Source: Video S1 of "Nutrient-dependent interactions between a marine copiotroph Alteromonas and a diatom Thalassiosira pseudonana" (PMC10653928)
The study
The authors grow the marine bacterium Alteromonas sp. strain L15 together with the diatom Thalassiosira pseudonana (Tp, strain CCMP 1335) under different nutrient conditions, and examine how each affects the other.

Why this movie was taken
It is a short-term microscopic observation of Tp cells after bacteria are added. Tp (10^6 per mL in filtered autoclaved seawater with 0.1% Zobell medium, an organic nutrient supplement) settled in a chambered cover glass. Then 10 µl of L15 suspension was dropped next to the field of view, and imaging began 1 min later. Single bright-field panel, 20x objective; no fluorescent markers are described for this movie. Pictures were taken every 10 s; the printed clock runs from 1 to 17 min. The file has more frames than that rate gives, so some may be repeats or editing effects. The paper says an arrow marks one Tp cell. Scale bar 10 µm.

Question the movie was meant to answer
Does the appearance of Tp cells change in the minutes after L15 is added, and if so, how and when?

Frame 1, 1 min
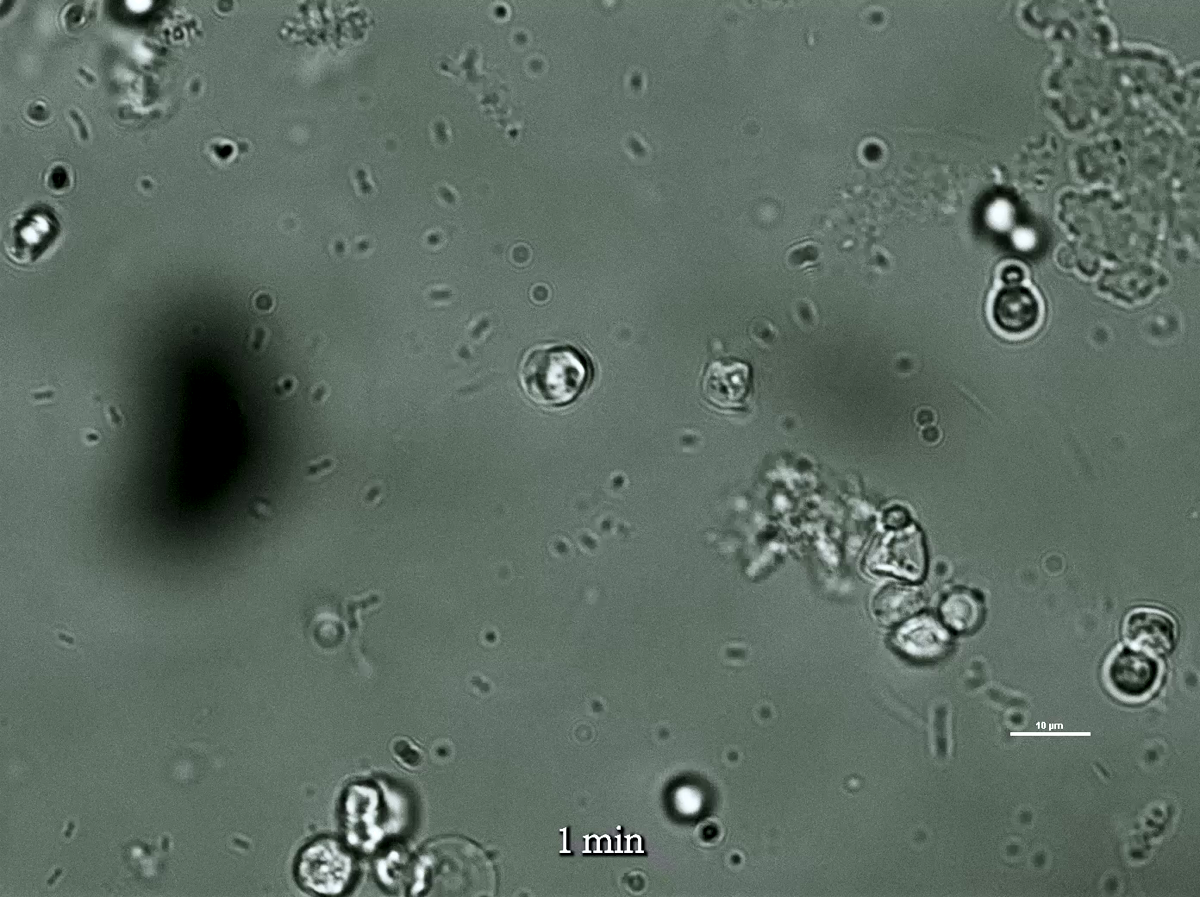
Two partners share this seawater: the diatom *Thalassiosira pseudonana*, a photosynthetic cell enclosed in a silica frustule of two valves joined by girdle bands, and *Alteromonas* L15, a heterotroph that lives on dissolved organic matter. Alteromonads typically swim with a polar flagellum and secrete hydrolytic enzymes, and the Zobell supplement gives L15 food that does not depend on the alga. The experiment asks whether L15 then harms the diatom within minutes. That is too short for much bacterial growth, so a rapid effect would have to come from the cells added, or from products they carry or release.

One minute after addition, bacteria have probably already reached the diatoms: rods about 2 µm long, the right size for L15, are scattered among them, though nothing labels them as L15. Several Tp cells, single or in small clusters, keep sharp outlines and refractile, structured contents, which suggests intact protoplasts but does not prove viability. The starting population is not uniform, however. One pale, thin-outlined cell in the lower cluster looks nearly empty, and granular aggregates, perhaps debris, mucilage and bacteria, lie nearby. With this little exposure, some of that damage may predate L15, so later changes must be judged cell by cell.

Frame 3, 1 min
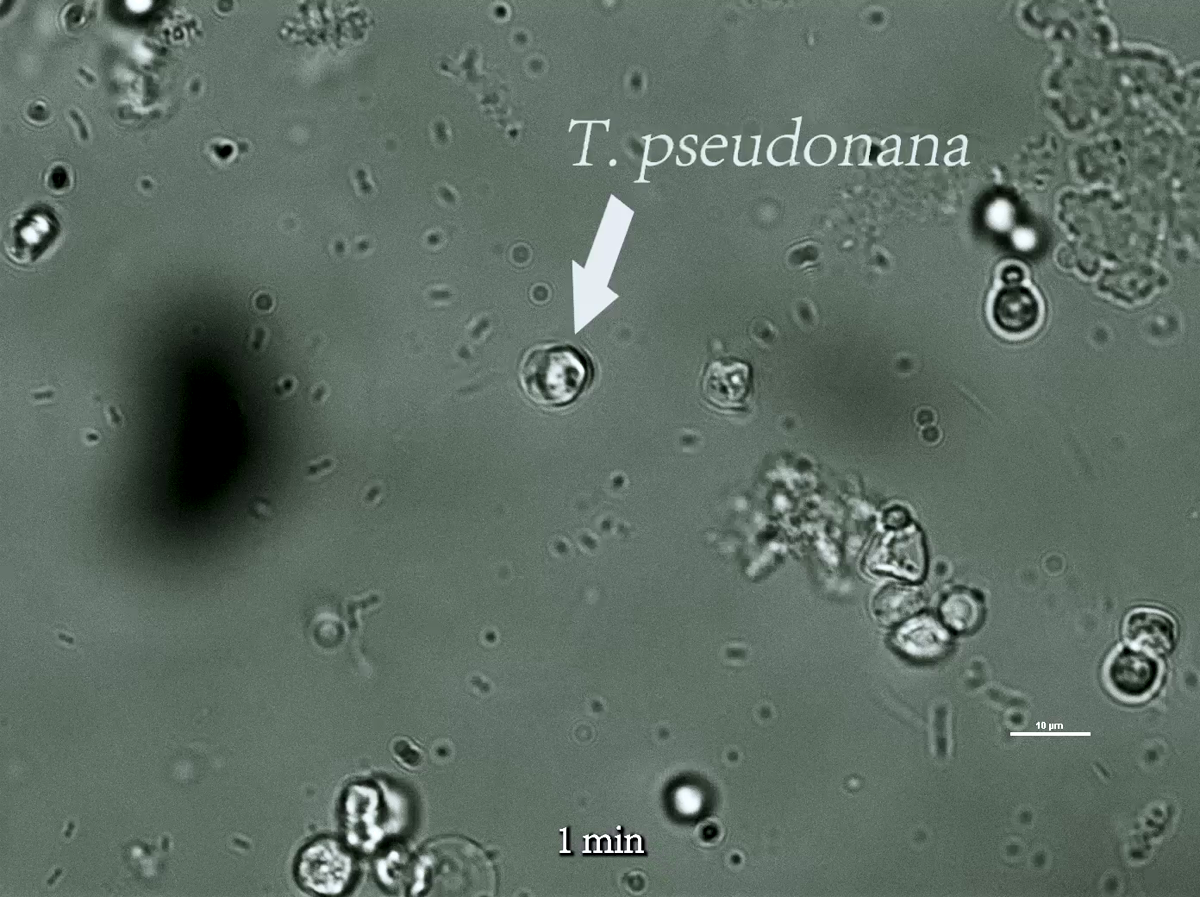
Neither the diatoms nor the bacteria visibly change here. Even the free rods keep exactly the same positions, so this is probably one image held while the authors mark a Tp cell, and it says nothing about whether the bacteria can swim.

The marked cell gives a useful baseline. It is about 8 µm across, with a firm, slightly angular outline that fits a rigid silica frustule. Bright, refractile contents with darker bodies toward the sides largely fill it; the darker bodies may be plastids, though bright field alone cannot identify them. No rod is clearly attached to this cell, whereas its smaller neighbour has a faint body at its edge that could be a bacterium. If L15 damages the protoplast, the contents should lose contrast, shrink or leak while the silica shell keeps its shape. An effect starting before any visible contact would point to something diffusible.

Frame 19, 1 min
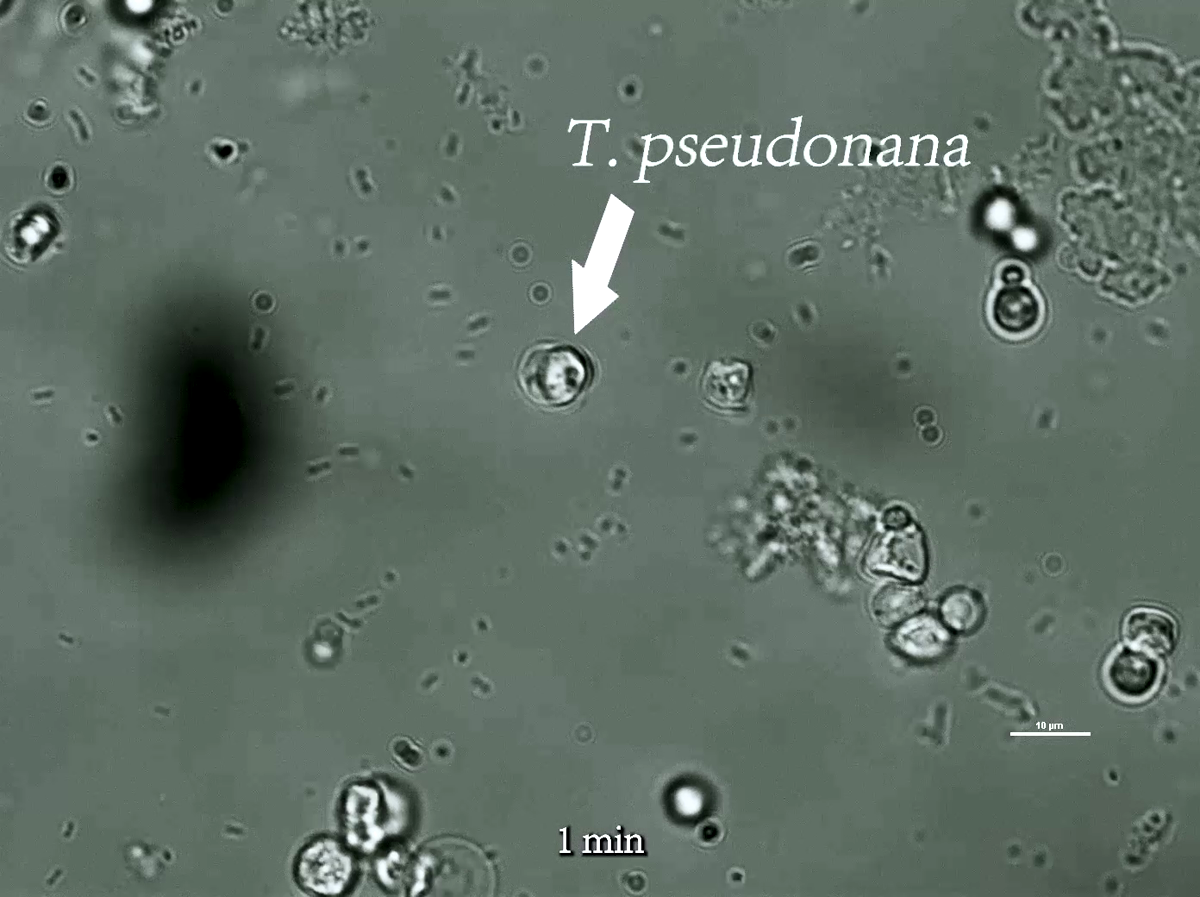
The bacteria are now visibly mobile, while the diatoms have not yet responded. Between images some rods leave and others appear in open water, while many neighbours keep their exact places, probably settled on or stuck to the glass. A bulk current should carry loose rods together, so this mixture suggests that part of the population swims. Thin streaks in the water early on could be fast swimmers blurred during the exposure, but images 10 s apart cannot trace individual paths or fully exclude drift and Brownian motion.

Contact with the algae looks brief so far. The faint body at the edge of the marked cell's smaller neighbour has gone, so it was not firmly attached, and another small body now sits a few micrometres from that cell without touching it. Both diatoms keep their outlines and refractile contents, as does the cluster beside the aggregate. Encounters, and any products the bacteria have released, have therefore caused no visible damage yet.

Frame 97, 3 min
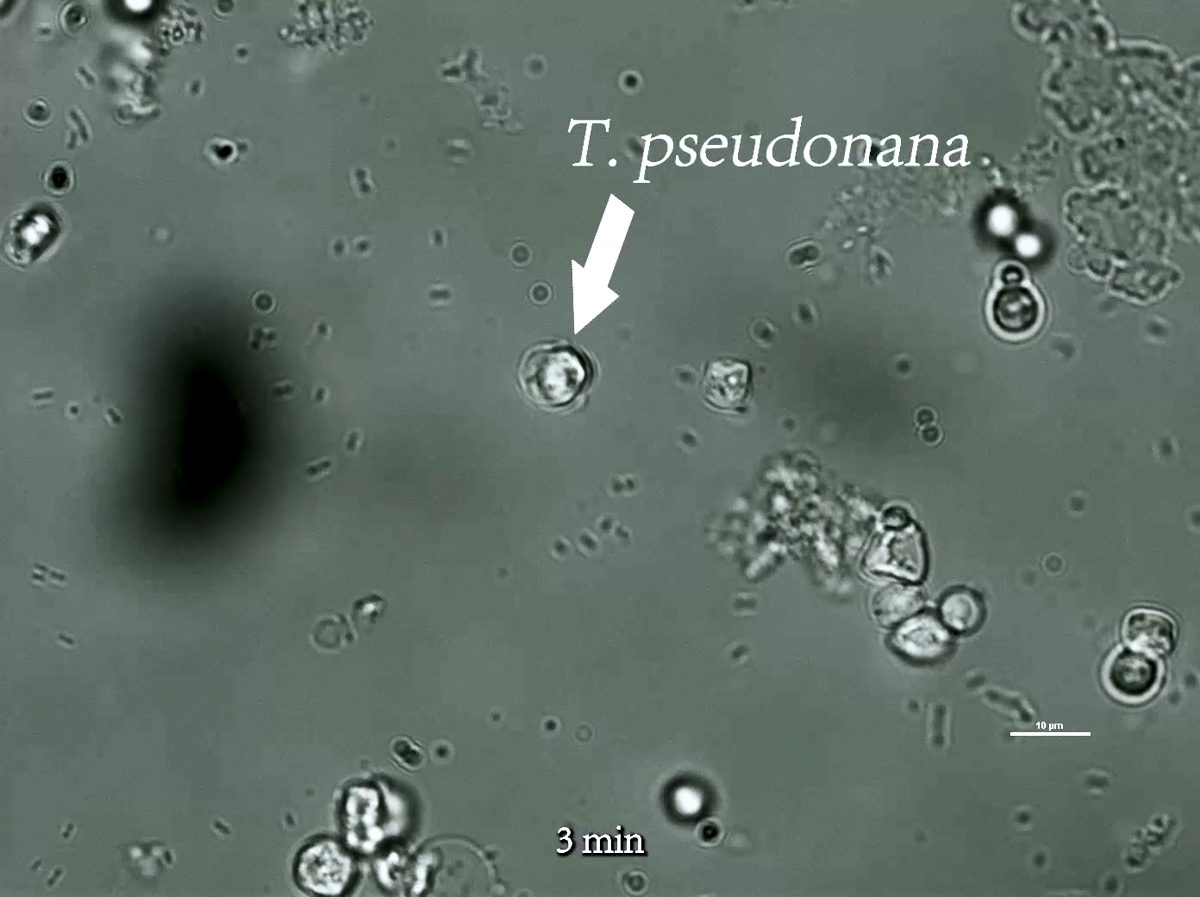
The marked diatom is changing slowly inside an intact frustule, while bacteria begin to settle against it. No picture in these two minutes shows an abrupt step. The dark bodies at its sides, perhaps plastids, can still be recognized at 3 min, but they are smaller, and the darkest part of the interior has shrunk by about a third. The diatoms in the cluster beside the aggregate and the haloed cell barely change over the same time, which argues against a general focus drift. The plastids may be shifting or the cytoplasm swelling around them, but a slow tilt of this one cell would look similar. Its contents stay refractile, so nothing suggests lysis.

Bacterial contact is now plausible. Before 2 min a small pale body, probably a bacterium slightly out of the focal plane, settles low on the cell's edge and stays there, and by 3 min a second one lies at the top. The association and the slow fading overlap in time, so a local effect of attached cells cannot be set aside in favour of a diffusible one, and neither is shown to be the cause. Elsewhere many rods have moved away or turned, while others remain fixed.

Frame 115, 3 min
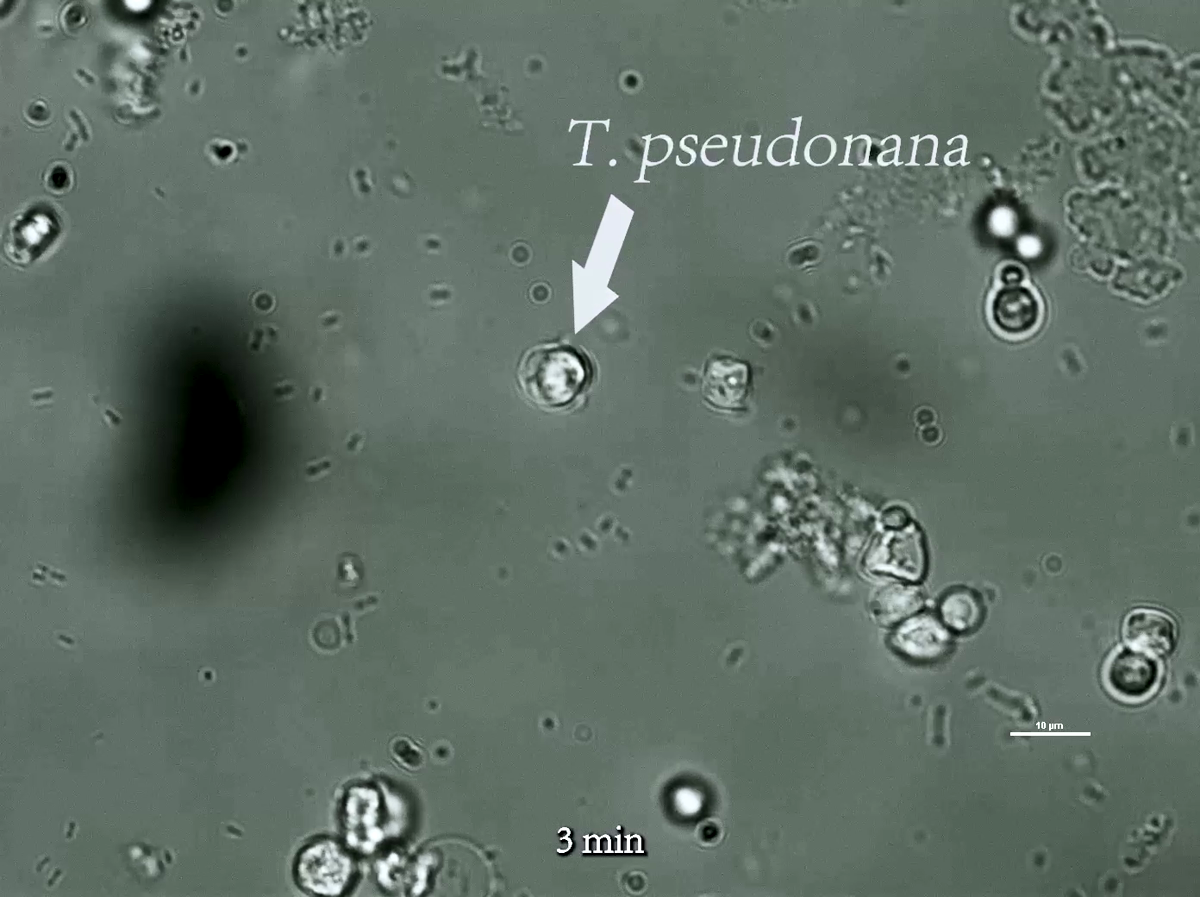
The marked diatom continues its slow change without any step: the dark bodies beside its bright interior are still recognizable, and the frustule outline is unchanged. Only a few pictures separate this from the previous moment, so the near-constancy says little about where the process will go. Persistent refractility and the lack of visible leakage argue against lysis, although a membrane leak too small to see would not show in bright field.

Bacteria hold to this cell rather than merely brushing past. The small pale body low on its edge, on the side facing the smaller neighbour, has now stayed for about two minutes, and the one at the top also persists with slight changes of shape. A third appears beside the cell in a single picture and is gone from there in the next, so brief and lasting contacts coexist. The bodies are probably L15 cells, but detached fragments would look alike. A body also lingers close beside the smaller neighbour, whose contents show no clear damage. The clustered diatoms look unchanged, while some free rods keep moving and others remain fixed.

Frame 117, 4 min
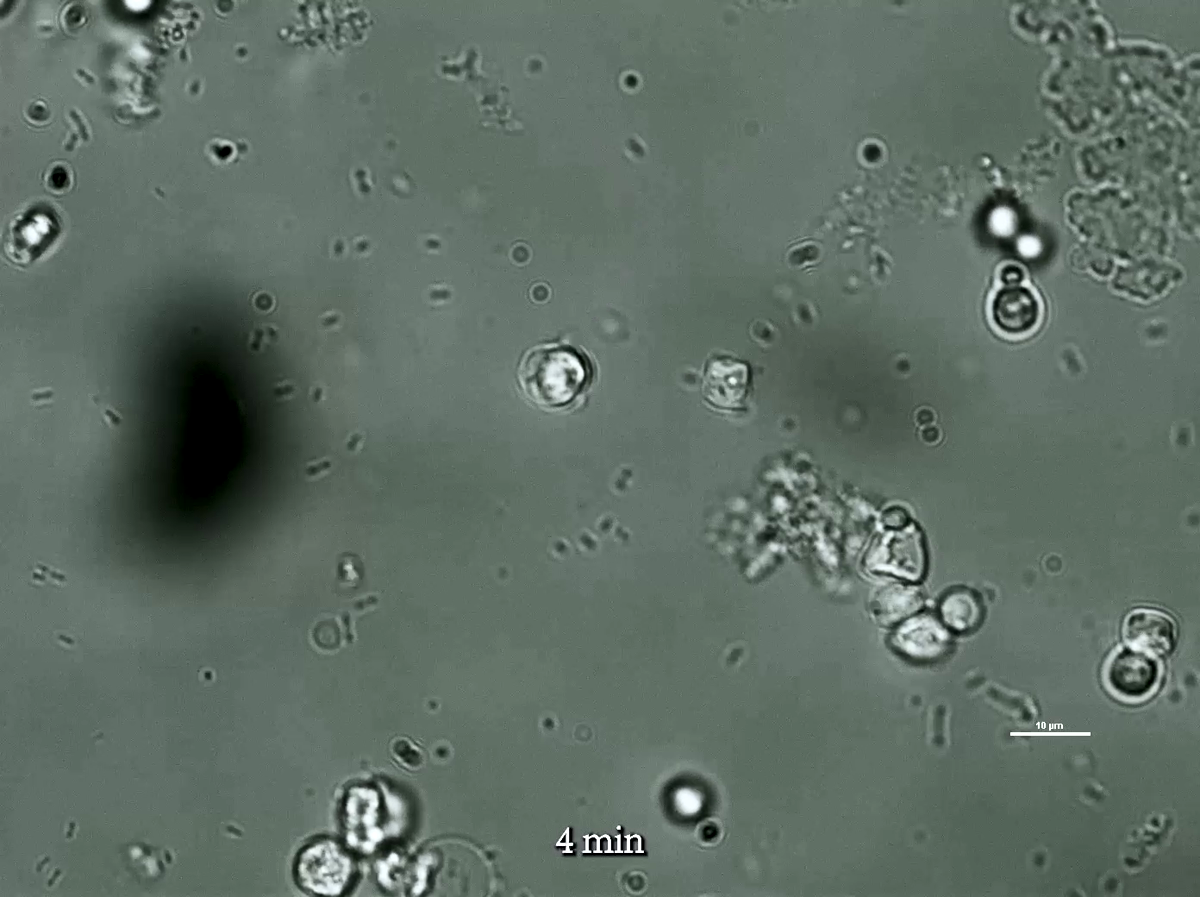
Neither the diatoms nor the bacteria can be said to have changed here, because the same image is held while the clock turns to 4 min. The marked diatom's slowly fading contents, its smaller neighbour and the cluster beside the aggregate are therefore exactly as they were, and the apparent stillness of the rods is no evidence for attachment or against swimming. The small bodies at the marked cell's edge and beside its neighbour must be judged from pictures taken further apart. The rod and dark round body now clear above the diatoms were hidden behind the label, and are not new arrivals.

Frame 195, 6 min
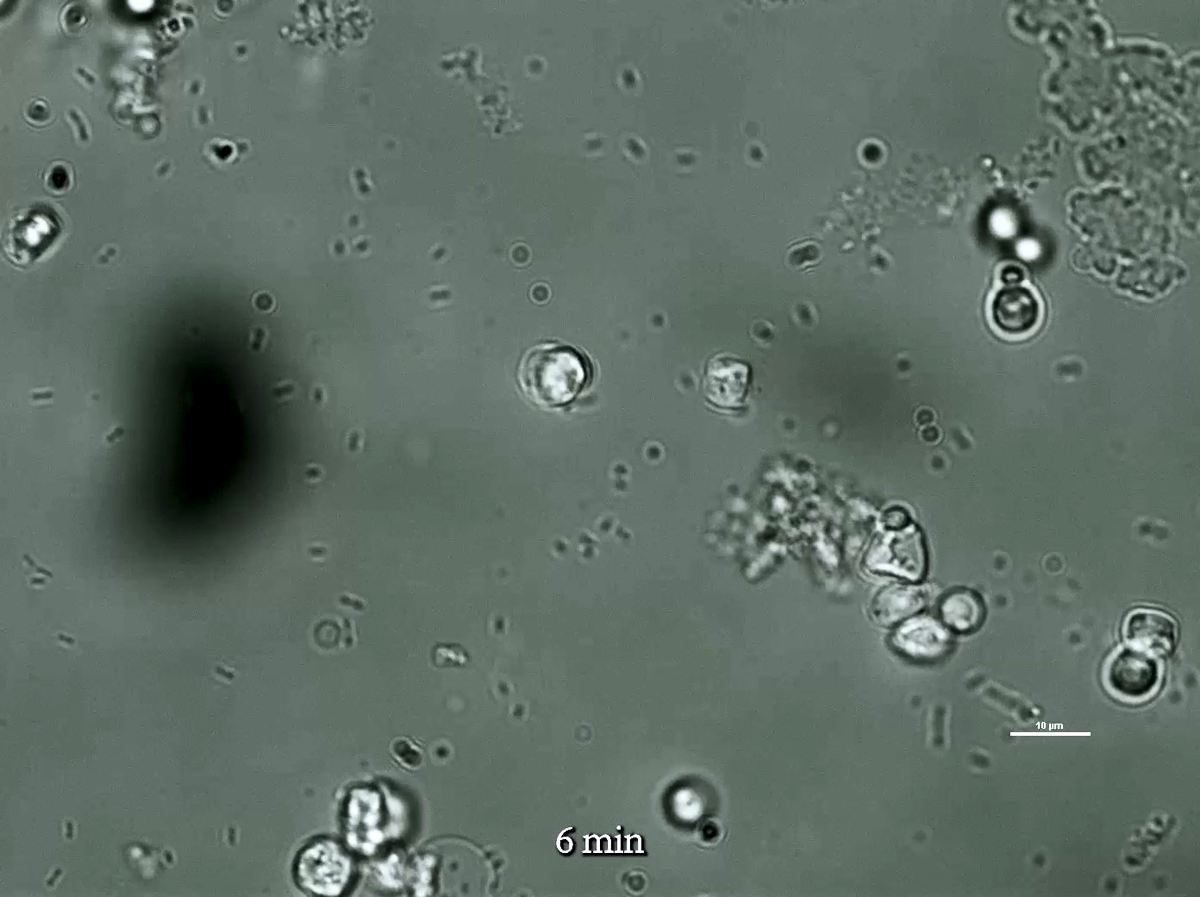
The first abrupt change in a diatom comes at the end of this interval, at about 6 min, and not in the marked cell. The isolated, strongly refractile round cell beyond the bottom cluster keeps a uniformly bright centre and a complete dark rim for five minutes. Then, within about 20 s, a dark spot opens in the bright centre and the rim fades on one side. Its protoplast has probably shifted or lost part of its refractile content inside the shell. A change of focus is unlikely, because the dark body touching it and other diatoms stay as they were. No rod is visible against this cell, so contact is not obviously required, although one above or below the focal plane could be missed.

The marked cell goes on changing gradually: its dark side bodies shrink further and break into smaller pieces, within the same frustule outline and without visible leakage. The body at its top left early, and the one low on its edge stayed until about 5 min. By 6 min a rod lies on that same side, so this surface is visited repeatedly. Beside the smaller neighbour, one body became two, then one again. Attraction by algal exudates would give such visits, but so would chance encounters.

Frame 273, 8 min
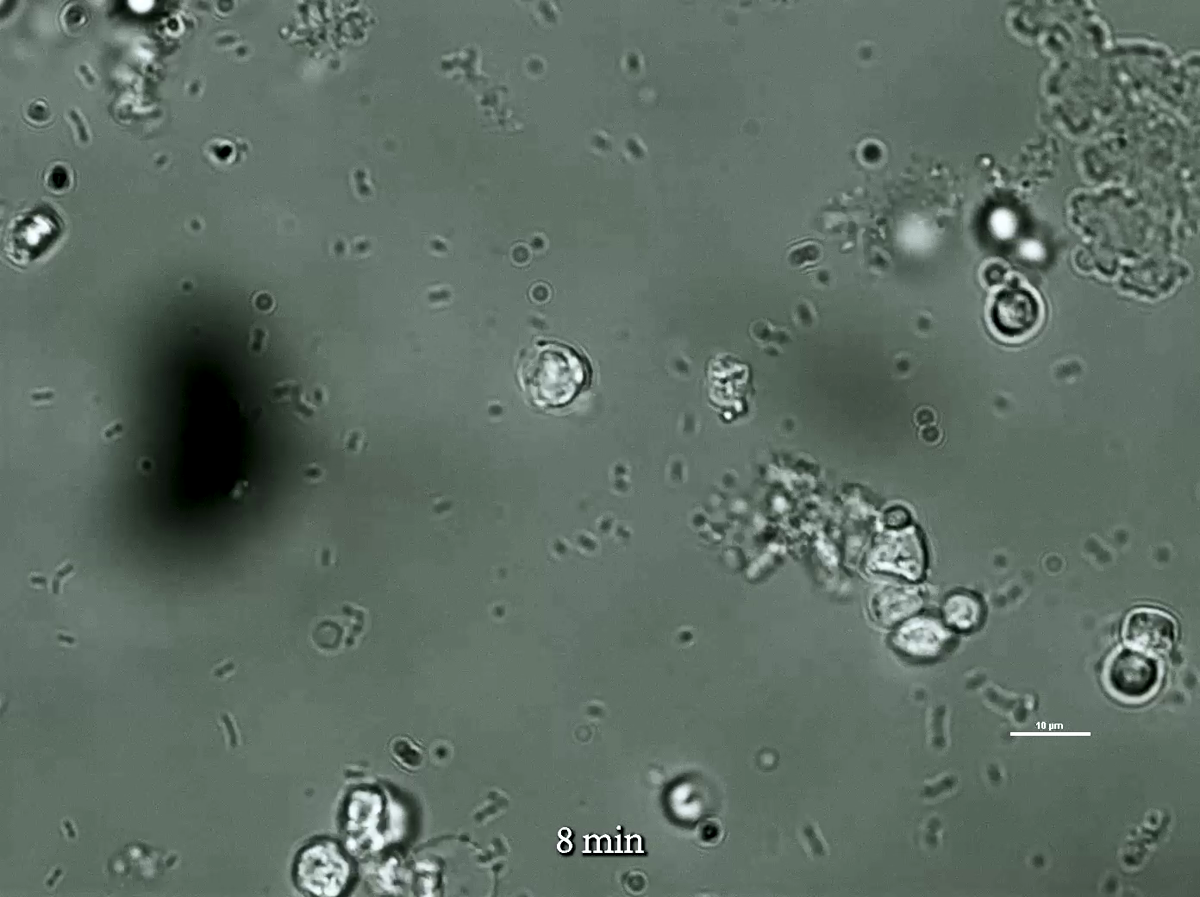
Three separate diatoms change within the same 10 s picture interval as the clock reaches 8 min. The smaller neighbour's squarish body abruptly becomes narrower and ragged, and bright granules protrude from its lower end and stay there. It has probably opened between its silica parts, releasing cytoplasm or lipid droplets. In the marked cell, the dark side bodies had faded away by about 7 min. Now its bright mass turns dull and granular in one step, and pale material appears just outside its lower edge, perhaps leaking cytoplasm. In the haloed cell the interior rearranges, and the small round body riding on it is displaced sideways. The cluster beside the aggregate does not move at that moment, so neither a focus shift nor a jolt of the stage explains this.

Such timing in cells 20-40 µm apart fits a shared diffusible trigger, for example a secreted enzyme reaching a threshold, but fluid motion, light or handling stress would also be shared. An out-of-focus body does drift through the upper water in these minutes. Bacterial contact is not excluded either. A rod had lain against the marked cell's lower side and a small body at its top before the step, and a rod-sized body crossed the face of the round cell in the cluster. No pile-up is seen. The angular cell keeps its outline, though its interior grows more granular.

